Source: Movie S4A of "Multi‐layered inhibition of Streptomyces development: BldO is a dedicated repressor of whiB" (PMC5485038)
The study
The authors examine what bldO, which encodes a putative transcription factor, does in Streptomyces venezuelae, a filamentous bacterium that grows as branching hyphae and can also form spores in liquid medium. They use mutants, reporter strains and live imaging.

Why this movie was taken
It is the transmitted-light companion to a fluorescence movie of wild-type S. venezuelae carrying bldOp-ypet, in which the bldO promoter drives the yellow fluorescent protein YPet. Only DIC (grey, cell shape) is shown here; no fluorescence is visible. Spores were loaded into a microfluidic plate at 30°C under flowing nutrient broth and left for 2 h before imaging. Single panel, 100x objective, one image per hour; the clock at bottom left (h:min) runs from 00:00 to 21:00. No scale bar.

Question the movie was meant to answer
How do the cells of this reporter strain grow and change in form over time, so that the timing and place of bldO promoter activity can be related to cell form?

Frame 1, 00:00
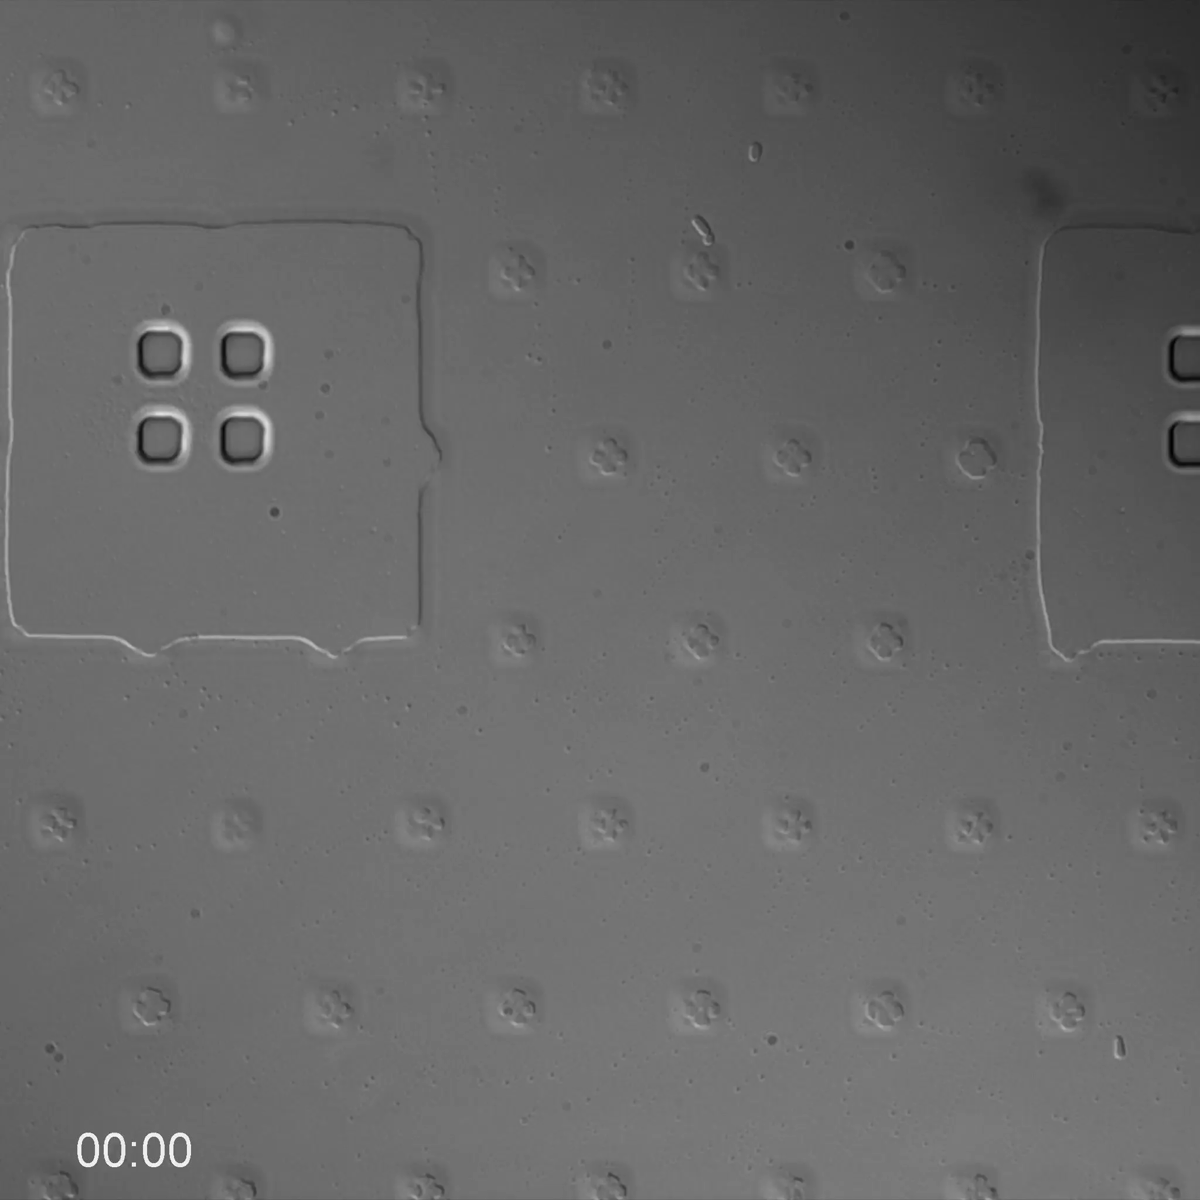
Streptomyces venezuelae begins life here as dormant spores, each a compact cell with a thick, protective wall. From other work, a spore that senses water and nutrients rehydrates, swells and pushes out one or more germ tubes. These extend only at their tips, where DivIVA gathers the wall-building machinery, and branch into a mycelium of long, multigenomic cells with few cross-walls. Later, rows of FtsZ rings can cut hyphae into chains of single-genome spores, and Bld and Whi regulators decide when that switch occurs. BldO is a putative transcription factor in this system. In this strain its promoter drives YPet, so the unseen fluorescence would report where and when the promoter is active, while DIC shows the cell form it must be matched to.

After two hours in flowing broth, the population is still at the spore or earliest germination stage, with probably four cells in the chamber. Two are short ovals lying alone. The third body is a short rod with a small round cell attached at one end; the sharp constriction between them suggests two neighbours from one spore chain that never separated, and the rod may already be elongating. No hyphae or branches are present. The repeated rosettes and large squares belong to the microfluidic chamber, whose low ceiling holds cells in one plane while medium flows past.

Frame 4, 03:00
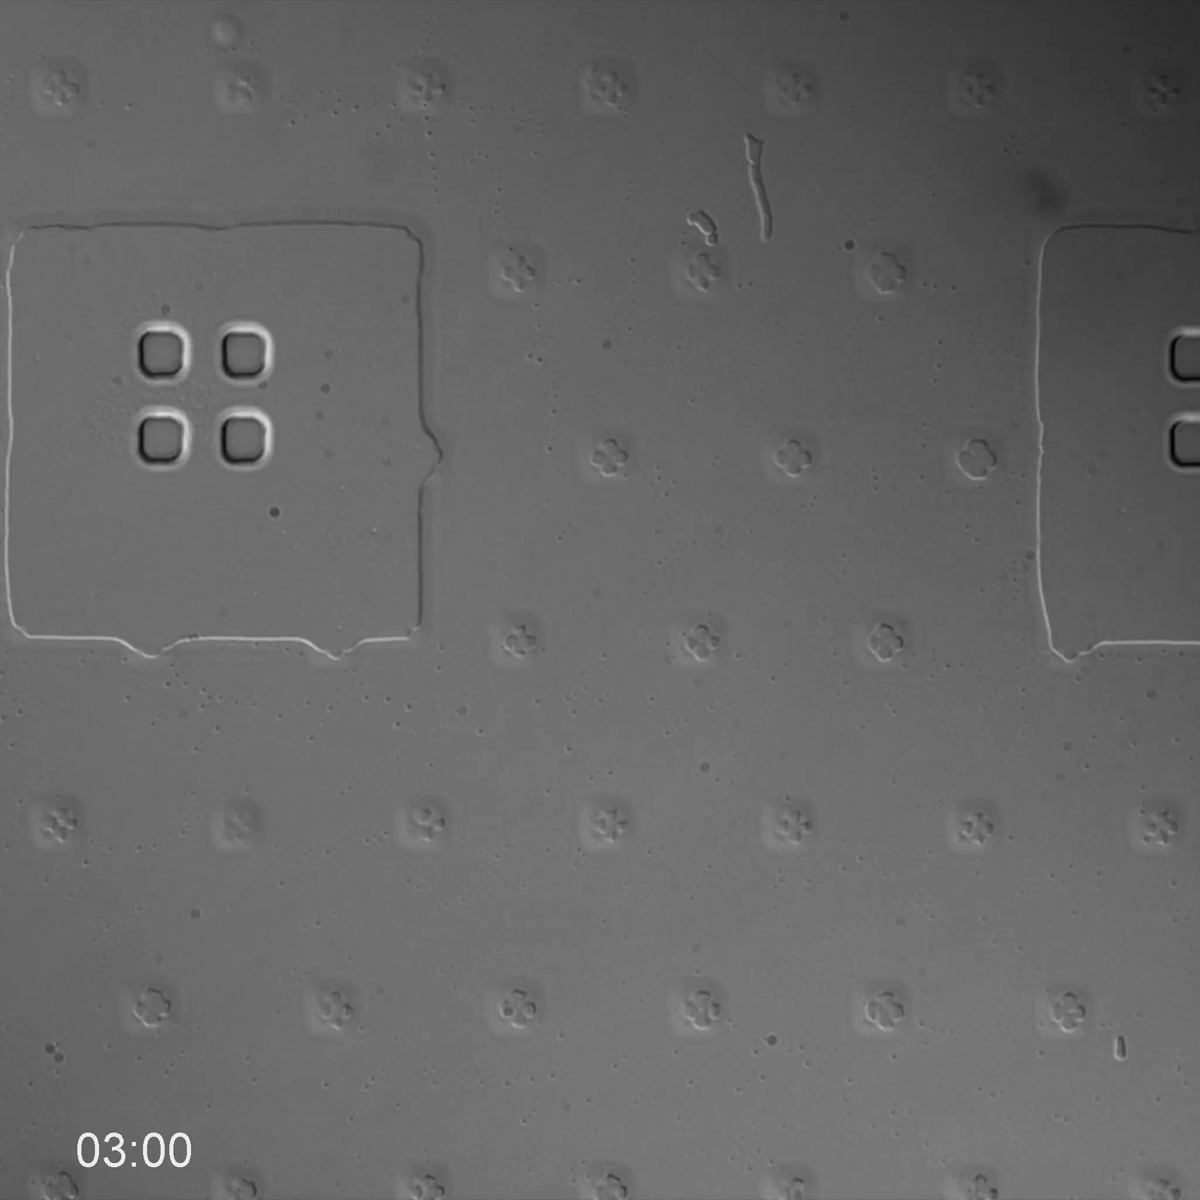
One spore has broken dormancy and now grows as a young hypha, while its neighbours lag. The upper oval spore mainly swells in the first hour, gaining about a third in area but only about a fifth in length, then roughly doubles in length in the second hour and more than doubles again in the third, reaching about five times its original length. The germ tube extends away from the spore, whose body stays near its original position. That fits polarized growth, in which DivIVA-directed wall synthesis probably adds new wall at the tip, although DIC cannot show the insertion site. The spore end has become flared and angular, perhaps the start of a second tube.

The neighbouring rod is about to follow: by 03:00 it has pushed out a small knob at its free end, while the round cell attached to its other end stays unchanged. The distant oval has swollen slightly but has no tube. Because all of them share the same broth, this asynchrony probably reflects differences between spores, so promoter timing should be matched to each cell's own stage. No definite branches are present yet.

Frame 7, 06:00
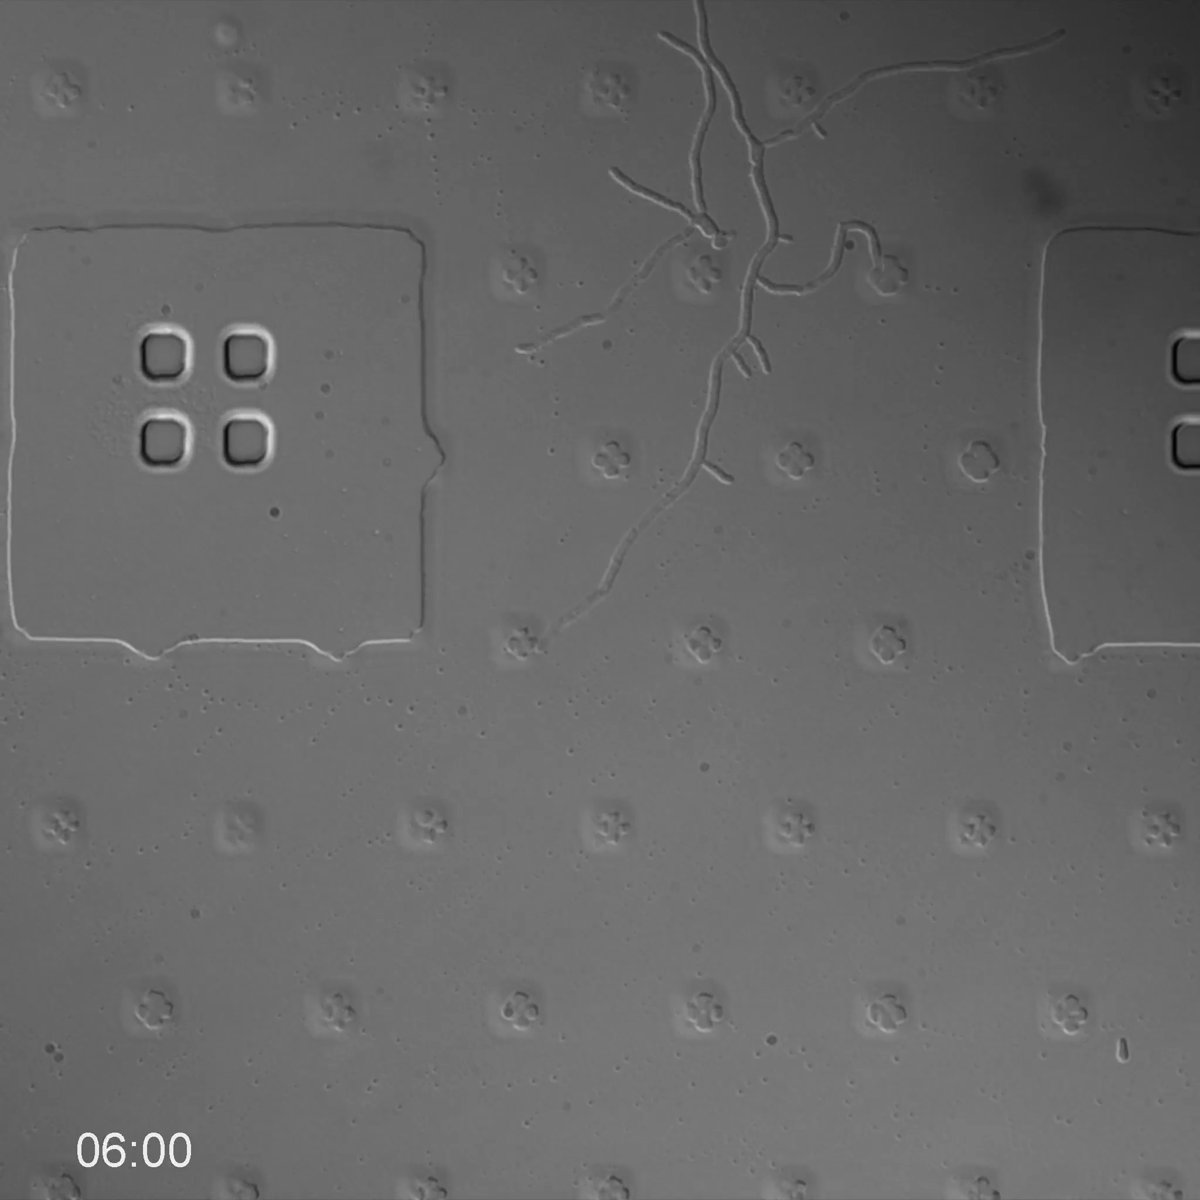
The germlings have become small mycelia, with growth now multiplying through new tips as well as the lengthening of old ones. The leading hypha's main tip advances farther each hour, while its spore end and the base of its first side branch stay almost in place. This supports tip growth: the older wall does not stretch. The flared spore end produced two further tubes, confirming more than one outgrowth, and one has now left the field.

The first side branch appears by 05:00; an hour later it is long and curved, and several short buds line the older hypha well behind its main tip. In S. coelicolor, DivIVA foci that split off from the tip and stay behind seed such branches (PMC3297577); that is probably happening here.

The neighbouring rod is now clearly germinated, with three long hyphae. The round cell attached to it stays a separate body and has begun to put out small buds of its own, so the pair were two cells germinating about two to three hours apart. The distant cell has no germ tube and may be deeply dormant, slow or dead. No spore chains are visible, so any promoter activity now would belong to vegetative growth.

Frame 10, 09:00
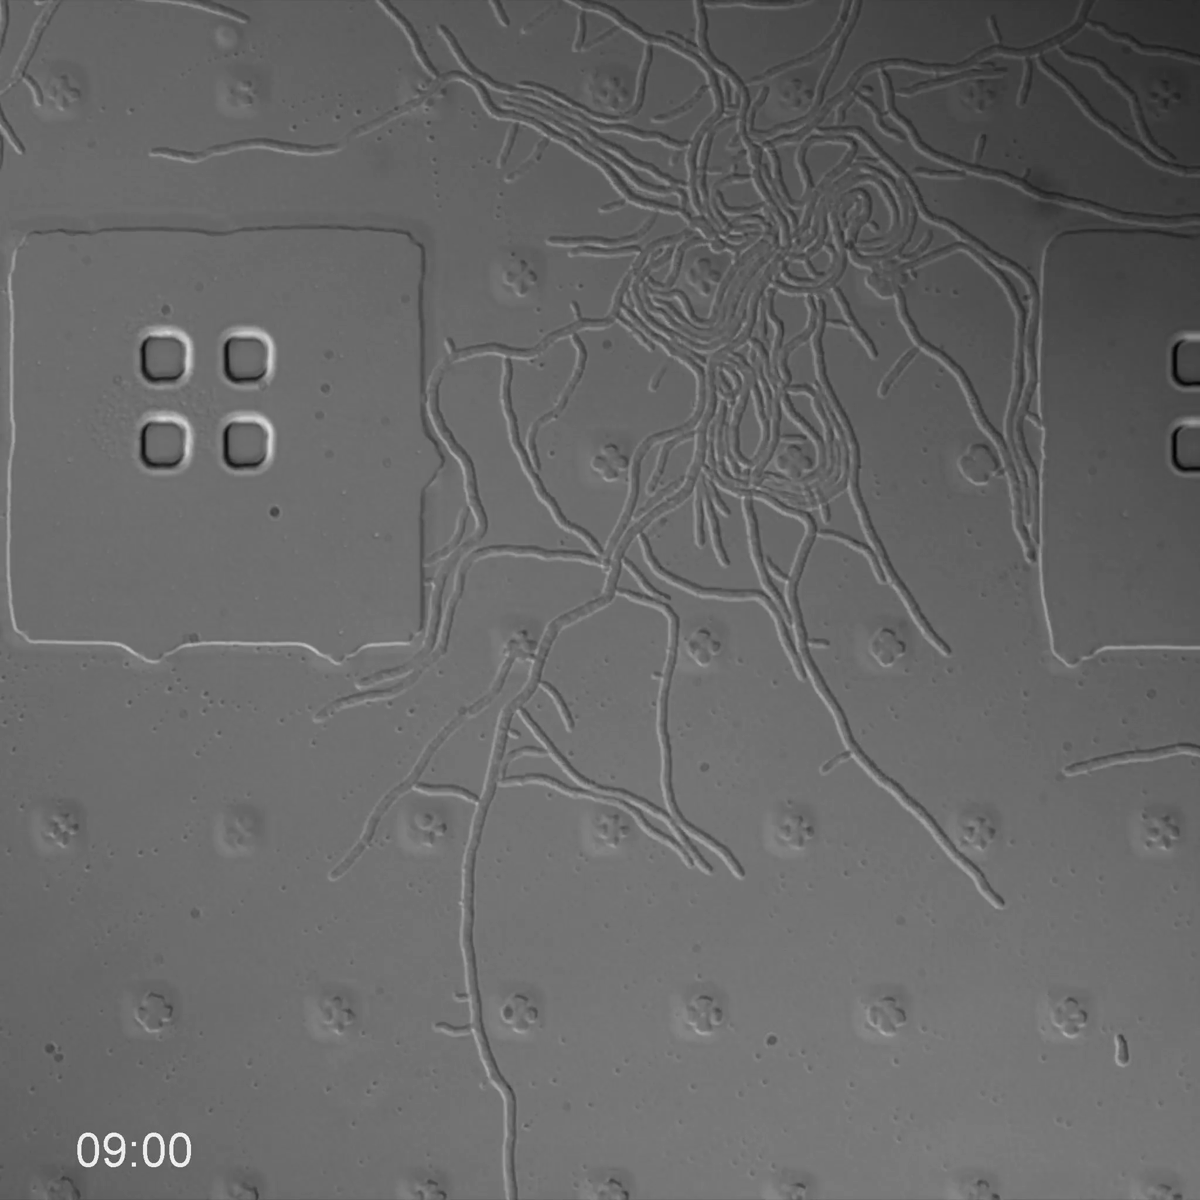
The colony is in rapid vegetative expansion, adding hyphal mass mainly by multiplying its tips. The main tip advances at a fairly steady pace before leaving the field, so the earlier acceleration has probably levelled off. Buds present at 06:00 have become long hyphae bearing branches of their own. New buds still arise well behind the leading tip, consistent with DivIVA seeding branches in older wall. More growing tips at similar speeds would give near-exponential growth in total length. The round cell beside the rod has also joined in, with tubes of its own by 07:00.

Tips that meet a chamber edge turn and run along it. Around the spores, branches follow neighbouring hyphae and pack into parallel bundles and nested loops by 09:00, probably because the low ceiling forces most of them to deflect sideways; a few hyphae already cross over or under others. Hyphae are also entering from outside the field, and their parentage is unclear.

The distant cell stays almost the same size until 08:00, then lengthens by about a quarter and narrows at one end by 09:00, so it is probably alive and starting to germinate, about seven hours behind the leader. Hyphae show no regular constrictions or spore chains, so sporulation has not visibly begun.

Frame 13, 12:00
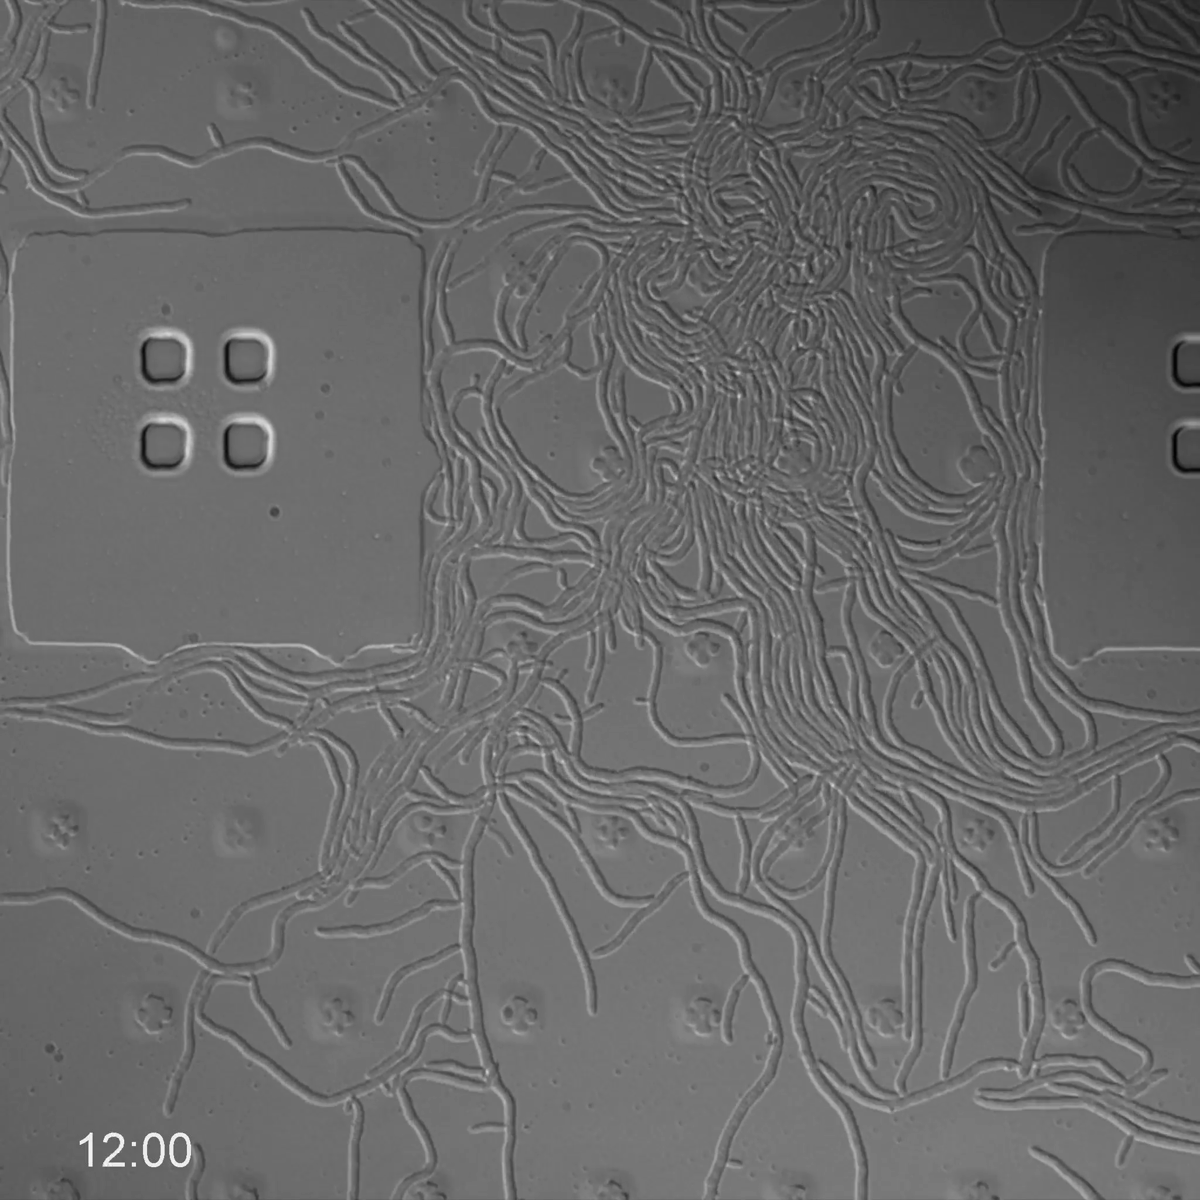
The mycelium is still growing vegetatively, and now it mostly fills the gaps behind its fronts. Two small buds on the leading hypha at 09:00 are branches by 10:00 and reach far from their parent by 12:00. Around the spores, hyphae have multiplied into sheets of a dozen or more parallel filaments.

This crowding now moves older hyphae. One long branch, nearly straight until 10:00, kinks by 11:00 and is swept into a bend by 12:00. Tip growth alone would not shift its older wall, so expanding neighbours are probably pushing it. At crowded hubs, more branches pass over or under bundles, so the low ceiling leaves some room for a second layer.

The distant cell has germinated. By 10:00 it has a narrow extension at one end and a bud at the other, and by 11:00 that bud is a tube about as long as the rest of the cell. It was therefore a slow spore, not a dead one. By 12:00 arriving hyphae occupy its place and the germling can no longer be identified; it has probably been displaced or buried. No spore chains are recognizable, although the dense core is hard to resolve, so promoter activity here would still be mainly vegetative.

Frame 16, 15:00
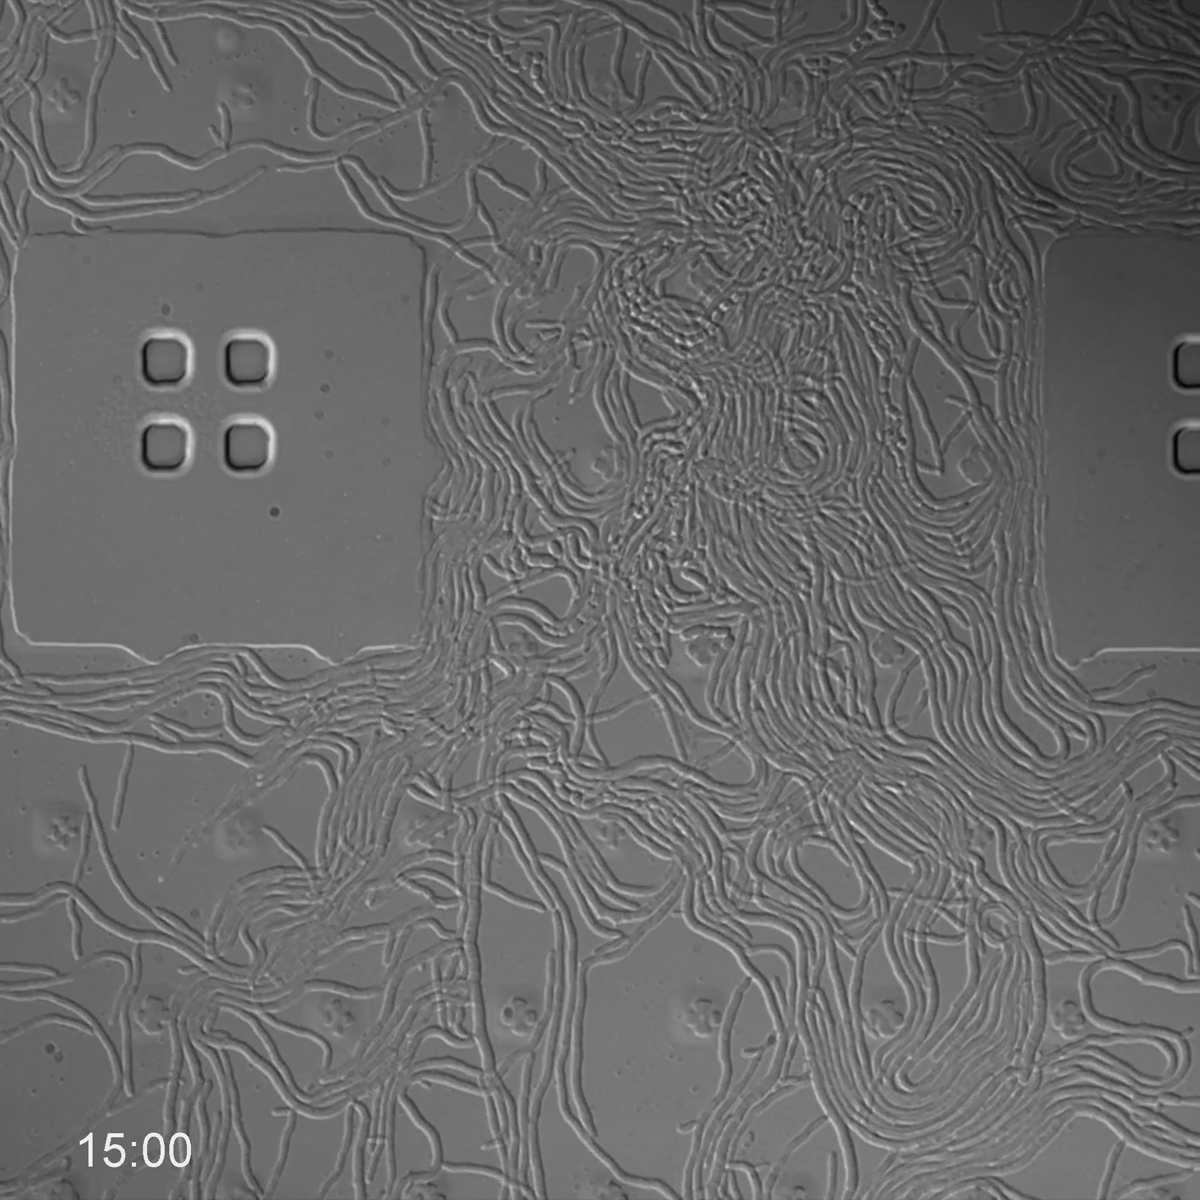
The colony now appears to be switching from vegetative growth to sporulation, beginning in its crowded, older core. At 13:00 its hyphae are still mostly smooth-walled, with only faint granularity. By 14:00 several filaments looping beside the spores' old position are beaded in rows with regular constrictions, and by 15:00 the rows are sharper and more core strands have joined. In other work, ladders of FtsZ rings build the septa that constrict and divide a hypha into single-genome spores, whereas isolated vegetative cross-walls do not constrict (PMC6428758). Sporulation septation is probably happening here, although DIC shows neither FtsZ nor DNA. Beside the left-hand chamber block, some thicker hyphae break instead into longer, angular segments, which may be damage or coarse, irregular septation.

The outer hyphae remain smooth and keep growing. Below the core, a few filaments become a curved sheet of many parallel hyphae by 14:00, and over the next hour the colony goes on spreading into its open margins. Hyphae within the sheets become wavier, as expected if they lengthen under confinement and buckle.

Local crowding or nutrient depletion could favour the switch despite the flowing broth. Promoter activity must now be matched to each hypha, since both stages coexist.

